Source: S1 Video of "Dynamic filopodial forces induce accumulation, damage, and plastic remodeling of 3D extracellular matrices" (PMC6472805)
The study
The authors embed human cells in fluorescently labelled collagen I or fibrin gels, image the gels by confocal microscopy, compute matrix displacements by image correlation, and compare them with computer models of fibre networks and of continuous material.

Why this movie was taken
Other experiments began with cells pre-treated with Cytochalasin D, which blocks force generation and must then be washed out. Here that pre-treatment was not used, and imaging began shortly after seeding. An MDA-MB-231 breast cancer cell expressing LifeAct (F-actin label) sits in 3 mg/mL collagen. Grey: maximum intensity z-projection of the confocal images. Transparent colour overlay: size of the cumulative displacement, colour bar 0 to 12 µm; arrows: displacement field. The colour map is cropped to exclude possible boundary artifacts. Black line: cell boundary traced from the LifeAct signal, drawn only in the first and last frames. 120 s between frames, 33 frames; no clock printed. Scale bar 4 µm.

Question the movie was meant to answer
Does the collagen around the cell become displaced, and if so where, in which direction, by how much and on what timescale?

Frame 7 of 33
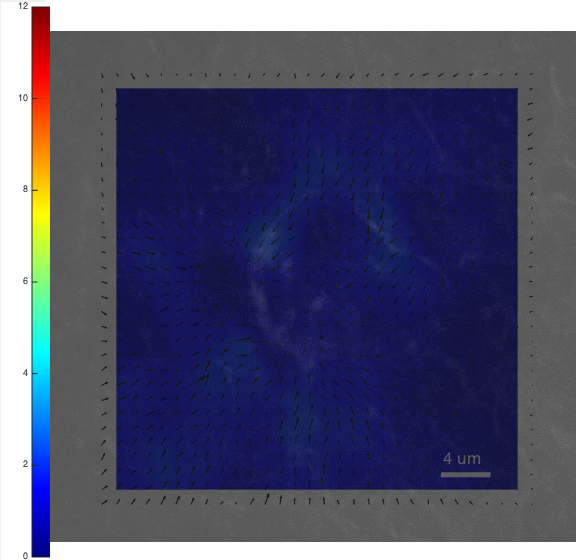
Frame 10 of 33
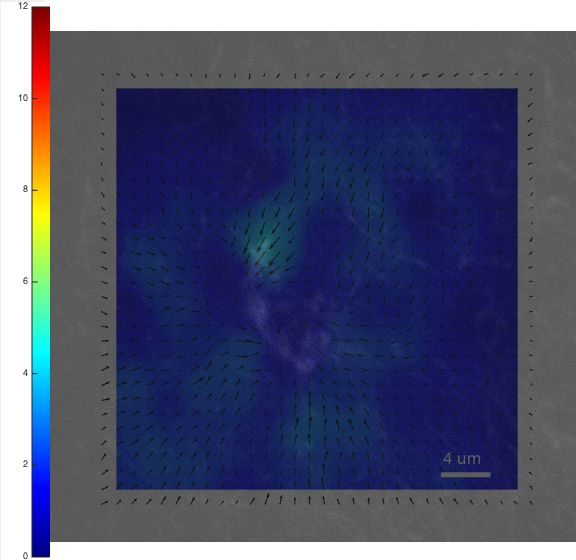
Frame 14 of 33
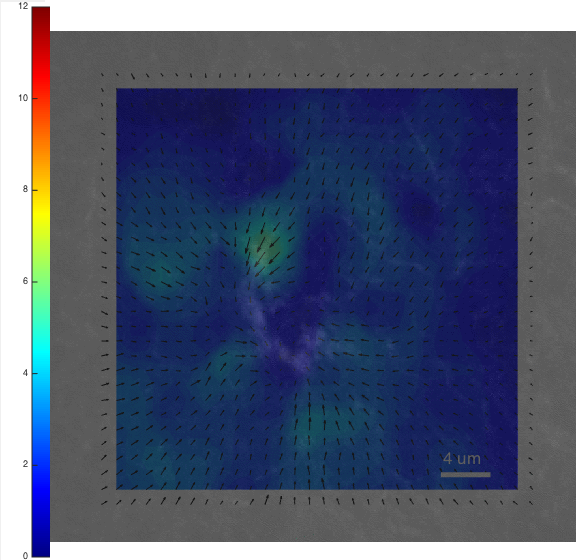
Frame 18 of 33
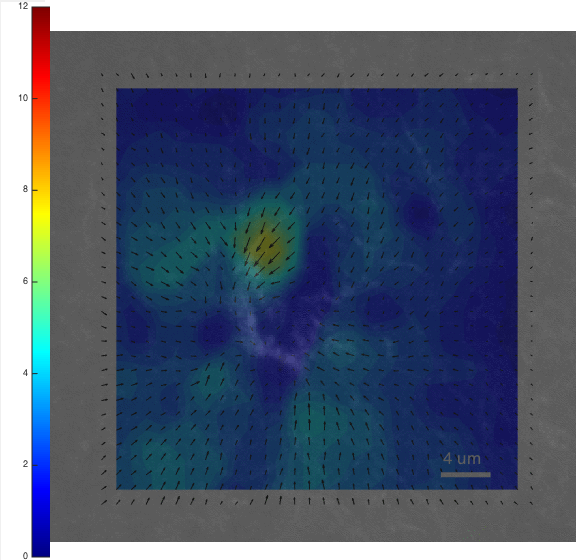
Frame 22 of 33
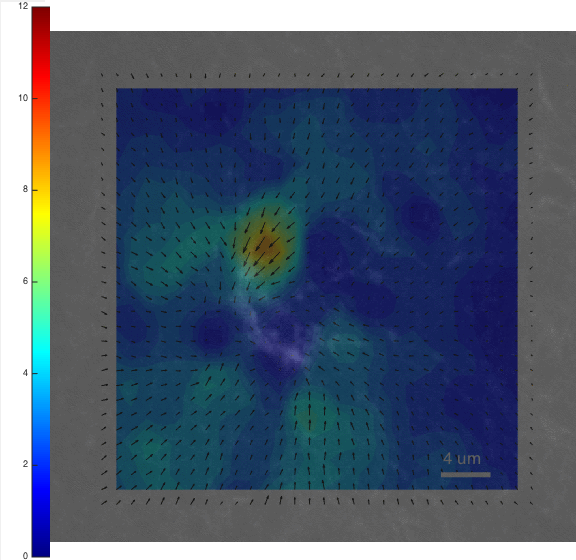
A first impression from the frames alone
The largest displacement is a stationary zone whose collagen moves along and slightly outward from the cell flank, so it may record fibres flowing past a fixed site. Seen: the maximum stays in the same place for about 50 min, in a zone roughly 5 µm across, while its value rises to about 8.6 µm. Its arrows point obliquely down and away from the centre of the first outline. A piece of collagen starting there and really travelling 8.6 µm would end outside the cell's final left edge, beyond the dense band, yet the visible end of the band slid only about 3.5 µm. Inference: the map probably sums step displacements at fixed positions, so the peak may count successive fibres passing one site. The average rate to frame 22 is about 0.2 µm/min. A conveyor-like transport of fibres along the cell surface, by cortical flow or repeated short protrusions, would explain a fixed site with continuing throughput and no cell shrinkage. Correlation error in crowded fibres is the main alternative. The earlier summary raised double counting; the stationary zone and the impossible endpoint make it testable.

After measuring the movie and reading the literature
Displacement hotspot overstates how far collagen moved
In this one cell, the brightest spot on the displacement map stays put and claims about 8.6 µm of collagen movement, but the collagen visible there moves only about 4 µm, so the extra is probably a measuring error and not fibres streaming past a fixed point.

A breast cancer cell in collagen gathers fibres against its left and lower sides. The displacement map shows one strong spot on the upper left flank, and the first reader proposed that it counts fibres streaming past a fixed site. The evidence is one spot in one cell. The authors' code and raw stacks were not available, so the cause of any error is untested.

The spot is real in the map. Its maximum keeps its position to about 0.25 µm from frame 10 on and rises to 8.6 µm at frame 23. It then falls to 7.9 µm, so continuing throughput is not seen. Collagen travelling 8.6 µm along the arrows would end outside the cell's final outline (inference).

I removed the colour and arrows and followed the collagen itself. A bright mass moves down and left through the site, travels about 4 µm, and clears it by about frame 16. Summing steps at fixed sites gives the same answer: 0 of 23 sites in the zone reach the map value, with a mean of 3.8 against 7.1 µm. Double counting at a fixed grid therefore does not reproduce the map here. Artificial shifts were recovered well.

By the same tracking, the map reads 1.6 to 2.1 times too high within 2.5 µm of the spot (larger at 26 of 26 overlapping points for frames 4-23), and about right on average farther away (0.99 to 1.11, n=74-105). The map adds about 3 µm after frame 14, although brightness at the site has dropped by more than half by frame 20.

Several measurements weaken this. If the map is read where tracks end, the excess from frame 4 is only 1.3. A site below the cell reads 1.6 to 1.9 on two points. An earlier fixed-window comparison found ratios as high far away as at the spot, and late far-field tracks disagree in the other direction. One edge site summed to 5.7 µm. The second movie does not repeat the excess, and there fixed-site sums do exceed material tracking.

Hidden vertical motion is unlikely, because these maps came from projected stacks. The most likely cause, inferred, is correlation error between a dense moving edge and the dark cell interior. The same failure is documented near free boundaries in hydrogels (PMC10541346), and the authors' caption warns of boundary artifacts. None of the figures opened shows the spot.

What survives is ordinary: about 4 µm of real, partly tangential hauling, mostly over by 45 minutes, consistent with the paper's recruitment account. Whether cortical actin flow drives it is untested.

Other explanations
1. Fixed-grid summing of successive fibres (the first reader), about 12 %. For: collagen crosses and leaves the site; in S2 my fixed-site sums exceed material tracking; one S1 edge site sums to 5.7 µm. Against: 0 of 23 fixed sites in the zone reach the map value, and sums equal material tracks.
2. Fine fibres sliding along their axis, unresolved (aperture problem), about 12 %. For: a thin strand feeds the mass. Against: its visible end stays near (305,203) in frames 18-33 by eye, and a tracked point there moved 1.3 µm in frames 13-23.
3. Global scale or unit error, about 7 %. For: a check ratios and the second site. Against: far-field ratio 1.0-1.1.
4. Out-of-plane motion in the colour, about 2 %. Against: maps come from projections; arrows scale with colour.
5. My tracker under-reading, about 2 %. Against: injection test; no window size changes it; cumulative median drift only 0.7 µm per axis by frame 22.

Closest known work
Nearest: PMC10541346 (opened by keyword). Image correlation near free boundaries under large deformation gives unrealistic displacement because the subset is displaced outside the material; incremental correlation accumulates error; it agrees with particle tracking farther away. Same: far-field agreement, near-boundary excess, impossible endpoint. Differs: hydrogel fracture, no cells. Left as new: only that one cell-matrix map probably shows this, a technical note.
PMC9098560 (opened by keyword): bladder cancer cells in collagen, largest fibre displacements correlate with dense actin; incremental 3D displacements. No hotspot accounting.
PMC6472805 (source, opened): continued recruitment by pulling filopodia.
PMC5299216 (abstract only): actin carries a bead rearward on a lamellipodium; a conveyor precedent in 2D.

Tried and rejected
Fixed-site against material summing in S1 (same answer). Six window sizes. Fixed-window projections on arrow direction, which did not single out the peak (1.5-1.8 there, 1.6-3.6 far away); I rely more on forward-backward checked tracks, since weak texture biases fixed windows, but it counts against locality. Arrow length as a test for hidden z-motion. S2 as replicate: no excess, far ratio 0.5. S3 viewed for actin, flow not measured. Two immobile features in a check are probably scale-bar graphics; excluded from the averages. A first dense-tracking run returned nothing and was repeated with fewer points.

